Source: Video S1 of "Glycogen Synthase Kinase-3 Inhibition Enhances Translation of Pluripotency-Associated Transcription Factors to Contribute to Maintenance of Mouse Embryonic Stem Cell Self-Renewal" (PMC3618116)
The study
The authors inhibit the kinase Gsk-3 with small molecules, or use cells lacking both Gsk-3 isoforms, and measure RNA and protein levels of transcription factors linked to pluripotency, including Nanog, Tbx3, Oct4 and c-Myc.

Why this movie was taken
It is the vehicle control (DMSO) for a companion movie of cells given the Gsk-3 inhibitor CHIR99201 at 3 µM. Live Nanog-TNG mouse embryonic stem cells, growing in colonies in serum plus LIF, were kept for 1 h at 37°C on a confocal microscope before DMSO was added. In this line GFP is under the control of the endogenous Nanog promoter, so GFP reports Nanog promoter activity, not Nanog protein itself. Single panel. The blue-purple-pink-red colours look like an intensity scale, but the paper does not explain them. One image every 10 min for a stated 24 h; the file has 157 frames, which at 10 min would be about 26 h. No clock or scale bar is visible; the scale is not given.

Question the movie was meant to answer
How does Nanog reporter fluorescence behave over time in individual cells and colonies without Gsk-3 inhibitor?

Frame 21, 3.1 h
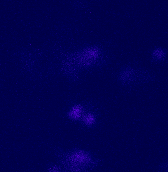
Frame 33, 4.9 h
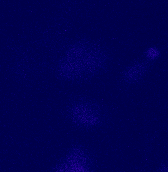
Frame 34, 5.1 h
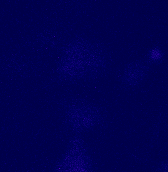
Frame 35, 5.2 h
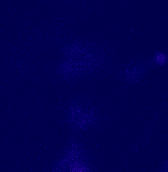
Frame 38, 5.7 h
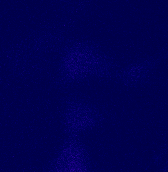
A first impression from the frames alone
Rounded cells used as a shape standard suggest a real reporter gain in some cells of the strongest group. Frames: rounded cells have sharp borders and similar geometry, so they are fairer to compare than spread cells. Treating the colours as a scale, the compact bodies at 17.1 h and the round mother at 18.5 h are brighter than any rounded cell at 2.0-2.6 h, even though at least one burst of division lies between. Known: division shares out stable GFP, so holding or exceeding the earlier level needs new synthesis. Inference: the Nanog promoter was probably active over many hours in some of these cells. This qualifies my summary, which put the net gain down mainly to more cells in view. Descent is untraced, the brightest early rounded cell is cut by the field edge, and brighter cells may have moved in.

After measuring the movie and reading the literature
Late dividing cells only match one early cell
Two strongly glowing stem cells that rounded up to divide late in this control movie were, at the same depth from the cell edge, about as bright as one cell that rounded up at 1.5–1.7 h and was not in the stills, so this comparison does not show a per-cell rise of the Nanog reporter, although it cannot rule out a small one.

Descent and total GFP per cell cannot be measured in this single-section movie, so promoter activity is untested. What can be tested is whether late rounded cells are brighter than early ones when cut alike.

Stem cells round up to divide, rise into the optical section and look brighter. The first reader compared only rounded cells, to remove this bias, and found late ones brighter. The colours do work as a scale: they fit a standard table and nothing saturates.

Against rounded cells at 2.0–2.8 h the statement holds: 18–69 early, 85–115 in the late strong group. But the stills skipped frames 11–12, where a cell at the lower edge brightens to about 91 and leaves. At equal depth inside the cell edge it reads 85.5; the two late mothers read 91.5 and 95.7 (frames 110, 111) and 85.4 and 87.7 (frames 120, 121). So 2 of 2 late mothers are within about 12% of this one early cell, which was still brightening.

Several measurements go the other way. Frame 111 exceeds the early cell by 12–20%. Late cell centres reach about 100–109, while the early centre is out of view. At frame 11 the early cell, nearly whole, was lower (66.8), and its sphere-scaled total was below the late ones. The other 4 of 5 early rounding cells were dimmer. A modest gain therefore stays possible.

Outside the strong group there is no rise (medians 49 early, 35 late), and the oval cell at 23.2 h is dim. Rounded shape is also a weak standard: one cell rises from 65 to 103 in 20 minutes, and a frame-92 mother is dimmer than its daughters.

A signal persists at the lower edge in 80 of 80 intervening frames, which fits a resident group without proving descent. GFP in such cells hardly decays over 6 h (PMC3602340), so if descent holds, keeping concentration through growth needs new GFP. That is expected: tracked Nanog-high cells keep producing reporter for several cycles (PMC4104113). Nothing new is left on this point.

The passages and figures I read in the source paper do not report this; the Fig 1C control strip stays dim and does not resemble this field.

One caution: both movies brighten at frames 11–13 as cells round, so part of the inhibitor's early increase could be shape. That is one field each.

Verdict: the stated difference exists for the stills compared, but a per-cell gain is not shown.

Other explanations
1. Real modest gain (about 5–25%) in the strong group: about 20%. For: frame 111, unmatched late centres, the lower reading at frame 11, and the 4 dimmer early cells if the late cells descend from one of them. Against: frames 120–121 equal frame 12 at matched depth.
2. Bright cells entered from outside the crop: about 8%. For: the early bright cell itself leaves through the lower border and the field drifts. Against: continuous bottom signal, 80 of 80 frames. Not excluded.
3. Display, gain or laser change: about 4%. Against: background fixed after about frame 30, noise slope 1.20–1.28 from frame 11 onward (1.38 in frames 1–5), no saturation. Laser power untested.
4. Refocus at frames 11–12: about 3%. For: both movies sharpen at the same frames. Against: 4 tracked early cells sharpen at different frames (two at 11–12, two at 13–17) and some split in two.

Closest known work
Nearest: PMC4104113 (opened at passages). Nanog reporter movies in serum+LIF, total fluorescence tracked and corrected for division; cells stay Nanog-high or -low for multiple cycles. Same: stable reporter and sustained production across divisions in some cells. Differs: tracked and quantified, H2B-fluorescent protein. Left as new here: nothing established.
PMC3602340 (opened at passages): GFP in TNG-A cells shows no decay over 6 h of cycloheximide, and 81.7% GFP+ against 54.8% Nanog+ cells. Same reporter type; no mitosis series in the passages read.
PMC5833898 (opened at passages): Nanog-GFP sisters more alike than non-sisters in maintenance medium; intensity also reflects GFP degradation and cell size.
PMC5479053 (opened at passages): limits of Nanog reporters as proxies.
PMC3565777, PMC3861442 (not opened; abstracts only): models of Nanog heterogeneity.

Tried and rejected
Automatic roundness detection: undercounts the cut frame-12 cell. First matched-band script failed with an error, rerun; depth-matched discs added in a check. Sphere-scaled total GFP: late mothers 443–498 against 293 at frame 11, which goes against my reading, but rejected as a measure because frame 11 was not at its sharpest (edge slope 0.12 against 0.16–0.18 for frames 110–121) and daughters sum to 61–87% of the mother, or more than the mother at frames 92–93. Tracing descent by brightest point fails. Gain drift not supported.

